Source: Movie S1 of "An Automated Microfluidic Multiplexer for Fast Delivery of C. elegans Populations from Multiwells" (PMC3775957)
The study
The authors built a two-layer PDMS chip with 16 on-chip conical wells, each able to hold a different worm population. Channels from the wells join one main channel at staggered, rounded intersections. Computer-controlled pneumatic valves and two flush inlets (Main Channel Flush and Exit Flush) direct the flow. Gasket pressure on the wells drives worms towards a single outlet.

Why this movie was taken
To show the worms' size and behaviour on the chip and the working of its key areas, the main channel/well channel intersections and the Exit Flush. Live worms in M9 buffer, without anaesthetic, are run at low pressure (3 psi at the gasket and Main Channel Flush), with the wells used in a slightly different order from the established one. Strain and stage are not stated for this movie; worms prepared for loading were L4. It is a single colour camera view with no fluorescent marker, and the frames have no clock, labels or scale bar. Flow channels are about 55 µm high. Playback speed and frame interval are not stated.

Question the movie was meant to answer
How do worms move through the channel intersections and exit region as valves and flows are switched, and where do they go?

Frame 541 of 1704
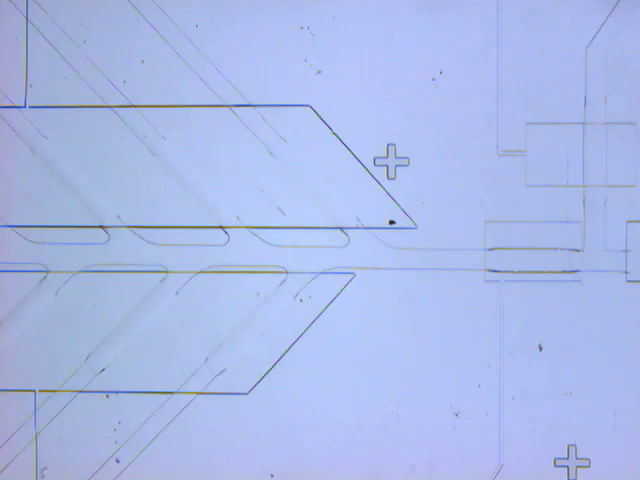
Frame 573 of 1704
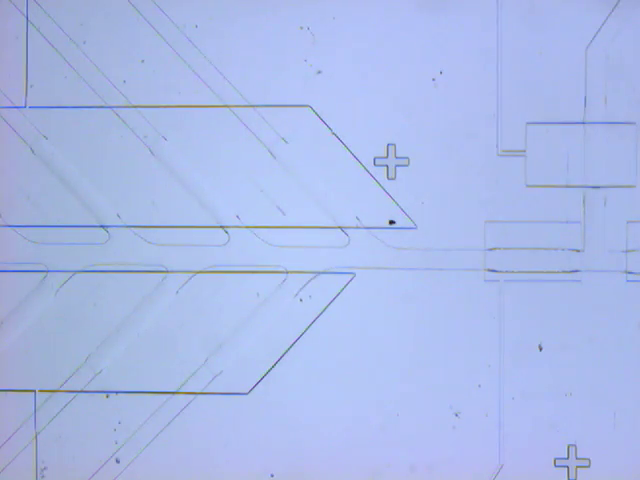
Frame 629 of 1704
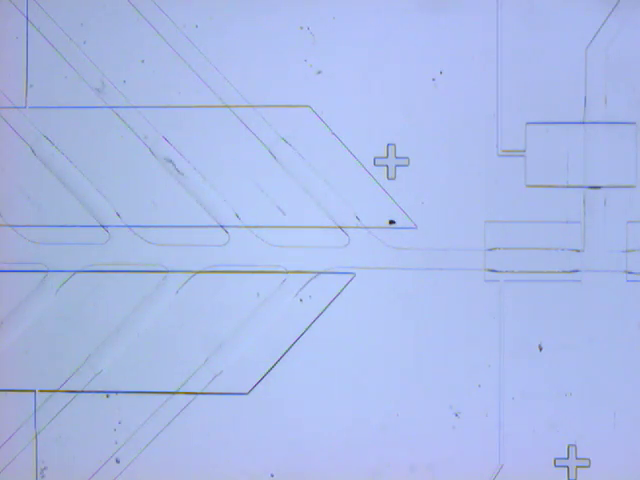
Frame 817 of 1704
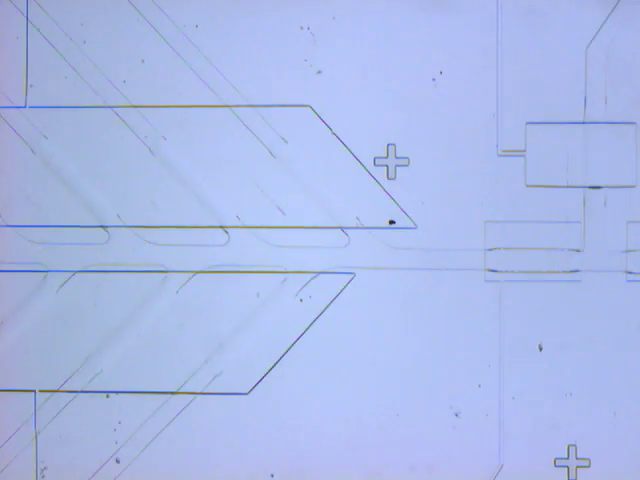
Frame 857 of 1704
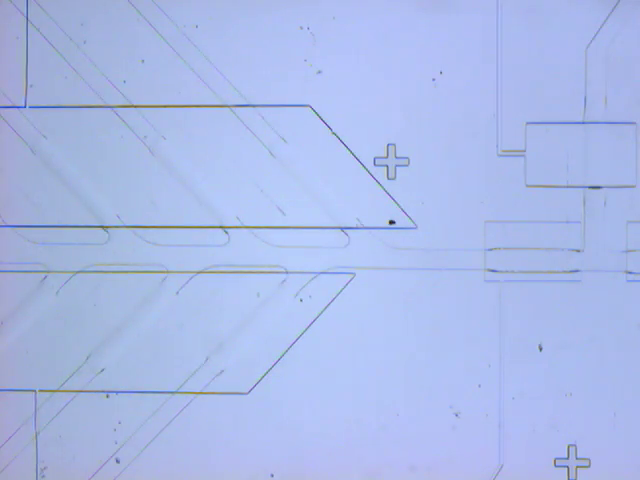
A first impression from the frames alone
Exit Flush reopens a gate that has only just shut, and it does so across every parallel well channel. Seen: after transfers two, four and six, the closing gate's channel walls fade and then become sharp again when the Exit Flush opens. At 1069 all channels in view on this bank look nearly as clear as during a transfer, although the gate outline is thickening. The walls stay clear for different times, until about 541 in the first flush, 1080 in the second and 1666 in the third. The opposite bank, seated for longer, does not clear in this way. Established: a push-down PDMS membrane seals only while control pressure exceeds channel pressure. Inference: flush starts before the slow gate seals, so for a while fluid and any straggler could enter wells other than their own. That would be a hidden route for mixing populations. No worm is seen taking it.

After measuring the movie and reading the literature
Gate reopening is the chip's planned flush-back
The gate that seems to leak open just after closing is very probably taking part in a planned cleaning step, described by the authors and labelled in their second movie, that pushes leftover worms back into their own well.

The chip must empty each worm population from its well without leaving stragglers to mix with the next. The first reader saw a gate that had just closed open again whenever the Exit Flush started, and suspected a leak between wells.

First, the limits. There is no pressure record, no tracer and no valve table for this modified sequence. Whether the gate is vented on command or partly pushed up by the flush cannot be tested directly, and the one indirect test, the fading rate of its outline, is slower than in normal opening in both movies, which goes against a full vent.

The reopening itself is real: 3 of 3 flushes and 3 of 3 measured channels. Three details change. The different durations are mostly an encoding effect, since the picture jumps every 270 frames, including at 541 and 1081, and half-fall times agree within ten frames per channel. The opposite bank is not inert: its gate begins to open in the last 15-20 frames of 3 of 3 flushes, the last with no transfer after it. And in 1 of 3 flushes a straggler in its own well channel drifts wellward and is gone on the first decoded frame with the flush on.

The valves explain the event. As Exit Flush opens, the outlet valve closes and the main-channel valve stays open, so fluid is directed backwards. That is Step 4, 'flushback', in Fig 2B and Table S1, where the bank gate is opened for 0.7 s. In Movie S2 the gate that has just closed re-clears, and the other three fade in turn about 20 frames apart, in 4 of 4 cycles. The authors' caption 'flush-back' accompanies the start of 3 of these and comes late in the fourth. The 78-80 frame flush in Movie S1 would fit four such slots, two on gates outside the view; that is inference.

One gate covers channels from several columns, so they clear together, as in delivery. Flow into a well also needs its upstream valve open. Nothing was seen moving in the unused channels, which is weak evidence without a tracer. The authors mention dye-visible potential for mixing in the final chip and report none in strain counts at 20 psi.

I put flush-back at about 0.93 and a commanded gate at about 0.8, with flush pressure probably helping. A hidden route between wells is unsupported. The finding is ordinary and already in the source paper.

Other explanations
Passive lifting of a gate still commanded shut (the first reader's idea): about 0.2 as the main cause of the lower gate's reopening; a contribution is likely. For: the upward outline jump in 3 of 3 and the slow outline fall in both movies. Against: Table S1 sets V2=0 in Step 4; the captioned S2 event has the same slow dip; gates that had been shut for longer also open during flush, 3 of 3 in S1 and 4 of 4 in S2. Even if true, it would be happening during a flush-back.
Optical only (pressure sharpens walls, membrane sealed): under 0.05. For: walls at the main-channel valve sharpen too. Against: the straggler vanished at onset, 1 of 3; the opposite bank did not sharpen for about 60 frames, 3 of 3.
Codec refresh as cause: rejected; onset precedes the next 270-frame jump by about 45, 30 and 15 frames.
Hidden route into other wells: not supported and not testable here. No moving object was detected in the three lower channels over 496-573, 1054-1126 or 1609-1680, by a detector that marks worms throughout transfers, but no tracer was present in the unused channels.

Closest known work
PMC3775957 (source paper, opened; Figs 1-4, S2-S5, Table S1 and Movie S2 seen): same event, described and labelled as flush-back. What is left is only the unplotted time course of the gate and the size of any passive share. No other paper was opened. PMC5906459 (fluid delivery from multiwell plates) and PMC9124669 (PDMS macrovalves) were search results only; nothing in the openings shown concerns gate reopening.

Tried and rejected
Moving objects in unused channels and main channel during flush: none in the lower bank or main channel; 16 and 10 threshold pixels in one upper channel in flushes one and two lie at the brightness change of the opening gate. Straggler as a repeated flow tracer: found in 1 of 3 flushes. Different wall-clear durations: rejected, half-fall agrees within 10 frames per channel. Outline slope as a test of commanded against passive opening: slower than normal opening in both movies, so it does not favour a full vent, and it is equally slow in the captioned S2 event. Caption alignment: 3 of 4 at the start, 1 late. Three literature searches found nothing closer than the source paper.

